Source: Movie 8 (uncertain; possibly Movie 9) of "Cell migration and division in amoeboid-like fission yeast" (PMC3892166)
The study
The authors remove the cell wall of Schizosaccharomyces pombe lacking pck2 (a protein kinase C homologue needed for wall synthesis) with enzymes, let the cells recover into a weak- or partial-walled state (RP-pck2Δ) in sorbitol medium, and film their shape and behaviour.

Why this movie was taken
It is part of the description of the actomyosin ring in these cells. Greyscale fluorescence, apparently one panel. If Movie 8, it shows maximum projections of cells carrying Rlc1 (myosin light chain, marks the actomyosin ring) and Cut11-GFP (nuclear envelope), so both appear in the same grey channel. If Movie 9, the second marker is GFP-CAAX (plasma membrane) instead. The stated interval is 5 min over 90 min (Movie 8) or 10 min over 140 min (Movie 9), but neither matches the 41 frames in this file, so timing is unsure. No scale bar is known. The last frame is nearly dark.

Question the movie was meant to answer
How does the actomyosin ring behave over time in a cell with a defective wall?

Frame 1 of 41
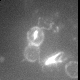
Fission yeast normally divides by assembling a ring of actin, myosin II and crosslinkers at mid-cell. As the ring constricts, wall synthases build a septum behind it, which anchors the ring and helps drive the membrane inward against turgor. Pck2, a protein kinase C homologue, promotes that wall synthesis. These pck2Δ cells were stripped of wall and recovered only a weak or partial one, with sorbitol balancing their osmotic pressure. The movie asks whether a myosin ring, marked by Rlc1, can still hold its place, close and divide a cell without firm support.

Three smooth round outlines of about the same diameter are most likely nuclear envelopes marked by Cut11: two nuclei abut and a third lies nearby. No plasma membrane is outlined around them, as a membrane marker such as GFP-CAAX would do, so the cell's shape and whether all three nuclei share one cell cannot be seen. Their bright contact is probably two envelopes overlapping rather than a division site. Over one nucleus an intense short bar is probably Rlc1, in a ring seen edge-on or a collapsed cluster, and the thin threads running out from the pair may be Rlc1-bearing cables. The very bright, forked mass beside them is probably concentrated actomyosin, in the same cell or a neighbour. Constriction cannot yet be judged.

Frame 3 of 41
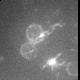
Myosin-bearing structures are contracting and rearranging without visibly dividing anything. The forked mass gathers into a compact body with thin arms early in the interval, one of them reaching toward the third nucleus, and the arms then change direction while the body stays condensed. This is what myosin II would do pulling actin bundles together with no anchored ring to hold them apart, though rotation of a ring or bundle in projection could add to the effect.

The bar over the upper nucleus tilts, crosses the nuclear outline, then becomes a smaller bright node at its margin, joined to looping strands that run well outside. That continuity supports reading the strands as Rlc1-bearing actomyosin, lying above or below the Cut11-labelled envelopes. The paired nuclei shift together but stay in contact and keep their size, so neither nuclear separation nor a completed division is evident.

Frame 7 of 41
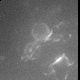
The actomyosin is cycling between clumps and cables rather than closing as a ring, so the condensation I described earlier was not a one-way collapse. The large Rlc1-rich mass quickly stretches into a thick bar, then a beaded string, and finally a thinner bundle with bent arms at both ends. The node beside the upper nucleus stays compact longer before it too draws out into a bar, while its looping strands give way to short separate pieces. Probably myosin keeps pulling on actin bundles that are poorly anchored to the cortex, so they slide, merge and break; a tilting ring could explain some of the lengthening, but not the beads and branches.

The upper nucleus stays round. The lower one's smooth outline fades, leaving spots and strands, either cables crossing it or a distorted envelope. Both nuclear envelopes dim by roughly a third while the surrounding haze does not, so Cut11 is probably bleaching or shifting out of focus, and the weaker Rlc1 signal cannot be read as myosin loss. No furrow is visible.

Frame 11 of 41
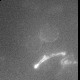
The actomyosin now assembles into what looks like a real ring and contracts, after the cycling between clumps and cables seen earlier. Strands beside the nuclei join into a long, curved, double line, which soon closes at both ends, as a ring seen obliquely would. It then shortens by about a third while its two strands merge and Rlc1 brightens at the ends. Tilting could merge the strands but would not readily shorten the long axis, so the ring is probably constricting.

It also slides away from the upper nucleus, as expected if little septum anchors it; in wild-type fission yeast stripped of their wall, equatorial rings likewise slide and eventually disassemble (PMC5863765). A straight side strand appears beside that nucleus, then vanishes, leaving a peak on the ring; probably a taut cable detached or was reeled in. The other Rlc1 mass loosens into a diffuse tangle.

The ring starts at about three times the width of the nuclei, so it probably formed near the cell's widest circumference. Both nuclei initially lie largely on one side, so closure might not separate them; the lower one then fades from view. No furrow can be seen without a membrane marker.

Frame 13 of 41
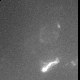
The actomyosin ring keeps constricting, and faster: its long axis shortens by roughly a sixth in the first step and about a third in the next. Both ends move inward by similar amounts, which argues against a cable reeled in from one anchor, though an unclosed bundle contracting along its length would look similar. Rlc1 grows brighter despite continued bleaching, so myosin is probably being concentrated as the circumference shrinks, as known from normal fission yeast rings.

The contraction is untidy. A fainter second strand briefly separates from the main one, then Rlc1 piles up at one end while the other end forks and wisps trail off the side. Uneven cortical attachment would probably produce this. The ring also continues to slip away from the upper nucleus, whose envelope is now barely visible.

The neighbouring Rlc1 tangle dwindles to small patches, and a new Rlc1-like spot appears beside the nucleus. Neither is visibly linked to the ring. Whether the membrane follows the ring inward remains unseen.

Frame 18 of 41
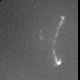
The contraction ends in collapse, and the actomyosin then builds a new cable. The old structure briefly opens into a double strand, shrinks to a compact Rlc1 clump, spreads into a triangle and settles as a smaller V-shaped knot. Meanwhile, separate Rlc1 segments appear between the clump and the nucleus and along the nucleus's side. They lengthen and join into one curved cable, over twice the nuclear diameter, running from the knot to well past the nucleus. Assembly from scattered pieces suggests that short bundles are captured and aligned by myosin; the shrinking clump may supply some of the Rlc1.

The cable's far end shows a hairpin, then condenses into a bright node, so this could be a new ring seen nearly edge-on. A gap then opens nearer the knot, probably a break under tension, though thinning is possible.

The old structure was closed at both ends earlier and opens into two strands again here, so it was more likely a ring than a single unclosed bundle. It collapsed without visibly completing division, and sliding toward a narrower part of a rounded cell may account for much of its shrinkage. The fading nuclear outline shows no clear displacement.

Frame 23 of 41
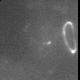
The actomyosin has closed into a genuine ring and is constricting. The cable's hairpin end and the knot prove to be opposite ends of one loop: a faint second strand appears between them, then the strands separate into an open ellipse. The long axis shortens in every step, by about a third overall. Opening probably reflects tilting, but tilt alone would not shorten the long axis of a circular ring, and the visible outline also shrinks. The earlier gap fills at once, so a lasting break under tension now looks unlikely; another brief gap beside the knot also closes, suggesting thin stretches are refilled or bridged.

The knot persists as a concentrated Rlc1 clump carried along by the ring, so myosin is not evenly redistributed. The whole ring also slides sideways, away from the isolated Rlc1 patches. In other wall-less fission yeast, poorly anchored rings slide along the membrane toward narrower regions; that could explain this shrinkage without a furrow, which this marker cannot reveal.

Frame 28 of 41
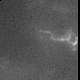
The actomyosin ring constricts, then loses its shape as new cables engage it. Over the first four steps its long axis falls by nearly half, with the last step slowest, and the outline grows rounder, so the ring is probably both shrinking and tilting. The Rlc1 knot stays at one end. Part of the ring now leaves the field, so its full circumference and any myosin loss cannot be measured.

Meanwhile short Rlc1 pieces lie beside the ring: a segment just off its side, briefly joined to it as a spike and then separate again, with fainter patches further out. Two long, beaded strands then appear within one step, the upper one running along the line those pieces occupied, so it was probably assembled from them. One strand reaches the ring near the knot; the other stops just short of the ring. In the last step a single thicker, kinked cable meets the ring, whose outline becomes angular, faint and possibly open. Myosin probably zipped the strands together and pulled on the poorly anchored ring, though one strand may simply have disassembled.

This resembles the earlier collapse followed by cable assembly, suggesting repeated attempts at ring formation. Rlc1 released from the shrinking ring could feed the cables, but no transfer is visible, nor is completed division.

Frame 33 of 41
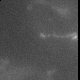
The actomyosin contracts into a clump again, then rebuilds a cable, which strengthens the case for repeated, failed attempts at a stable ring. The kinked cable loses over a third of its bright length in the first step, leaving a faint distal remnant, and about another third in the next, when the remnant disappears and a short, thick bundle remains. Myosin probably reeled in the near part while poorly anchored distal actin broke or disassembled. No closed ring can be recognised now, although part of the structure may lie outside the field.

The clump then loosens into splayed strands and folds into a hook, with less change in extent than when the cable shortened. Meanwhile a diffuse Rlc1 patch gathers near the old cable's far end. In the last step the patch appears as a compact node, joined to the clump by a thin, nearly straight cable. In normal fission yeast, myosin nodes capture actin filaments growing from neighbouring nodes and pull (PMC5614989); something similar could link these two. The surrounding haze brightens abruptly in the step when the patch first shows, however, so a focus shift might also have revealed an existing structure. Completed division remains unseen.

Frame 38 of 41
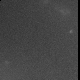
The actomyosin cable linking the Rlc1 clump to the distal node shortens by roughly 40%, almost all in a single step, without forming a recognisable ring. First its middle thins almost to background while both ends stay bright. The distal node then becomes diffuse along the cable, and a compact node appears about halfway to the clump, joined to it by a short cable. A small Rlc1 spot stays behind close to where the distal node lay, then fades within a step, so the node probably broke up and part of its Rlc1 gathered nearer the clump, rather than being reeled in whole. The clump also shifts slightly toward the node, so neither end looks firmly anchored.

The new node then spreads out and fades while the cable's length barely changes, more like disassembly than continued shortening. In the last step only a small Rlc1 spot remains, slightly further inward, probably the clump's remnant. The distant hazy signal also drops by more than half in this one step, which fits a change of focus or illumination better than gradual bleaching. The cable fades further than that drop alone would explain, but focus loss could contribute, so this cannot be read as complete ring disassembly or finished division.

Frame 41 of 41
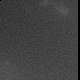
The last visible actomyosin loosens and disappears, with no sign that it closed as a ring. The small Rlc1 spot first broadens and puts out short wisps, then becomes a thin, faint strand displaced slightly from where the clump lay, and finally falls below detection. This probably reflects myosin leaving a bundle whose actin is disassembling; departure from the focal plane could look the same. The hazy signal from surrounding cells or out-of-focus material recovers as the spot thins, so the thinning is not simple dimming. The haze then falls by more than half as the strand is lost, but a strand dimmed to the same degree should still stand out faintly, and none does. The haze's recovery also shows that its swings come from focus or illumination, not bleaching.

Across the movie, Rlc1 structures assemble, contract, slide and collapse repeatedly. That fits myosin still generating force while a defective wall gives the ring poor anchorage, but neither a furrow nor completed division is shown.

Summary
Myosin II pulls on crosslinked actin to assemble and close the division ring, while new wall normally anchors it and supports the advancing septum. In these weak-walled pck2Δ cells, myosin-bearing actin bundles stay contractile but do not hold one stable form. Times are given as frames because 41 frames do not match the stated 5 min interval over 90 min. In frames 1–7, clumps stretch into bars, beaded strings and cables near three round nuclear envelopes. By frame 9 the strands have joined into an oblique ring about three nuclear diameters long, which shortens by about a third to frame 11 while sliding away from one nucleus, and further by frame 13, then collapses into a knot by frame 18. Scattered segments rebuild a long cable, which opens by frame 23 as a loop; this ring shrinks until frame 27, then deforms as new cables meet it. A clump remains, and by frame 33 a cable links it to a distant node. That link shortens by about 40%, mostly at frame 36, and the last strand is lost by frame 41, through disassembly or focus loss.

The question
The movie answers partly. The actomyosin ring is dynamic: it assembles from separate bundles, shrinks, slides and loses its shape, and new cables then form. Frames 18–27 are the best evidence, because the loop opens visibly and its long axis shortens at every step; frames 9–13 show an earlier ring, closed at both ends at first, that shrinks as it slides. Constriction and sliding toward a narrower part of a rounded cell cannot be separated here. Frames 28–38 show deformation and cable shortening without a recognisable ring. The movie does not show whether the cell divides, since the membrane is unmarked, no furrow is visible and part of the structure leaves the field. It has no walled control. Rings in wild-type cells stripped of their wall also slide and disassemble (PMC5863765), which supports poor anchorage as the likely cause, though it is not demonstrated here.

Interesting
1. The actomyosin appears to reassemble after collapse (frames 13–23, then 28–33). Division signalling may stay active until a ring succeeds. Confidence is fairly high for the first reassembly, lower for the second because focus or illumination changes at frame 31, and low for the signalling and for all structures belonging to one cell. A membrane marker with Sid2 or a spindle pole body reporter, in walled and weak-walled cells, would test this.

2. A concentrated Rlc1 knot persists on the second ring as it shrinks (frames 18–27). Myosin may exchange or spread slowly there, although a folded bundle would look similar. Confidence is high that the knot persists, low for its cause. Photobleaching the knot and imaging actin alongside Rlc1 would separate these.

3. The link between a node and a clump shortens abruptly (frames 35–36). Capture-and-pull may work over unusually long distances here, but a spot left near the old node favours break-up and regathering of Rlc1. Confidence in pulling is low. Faster volumetric imaging, laser cutting of the cable, and myosin or formin mutants would test it.

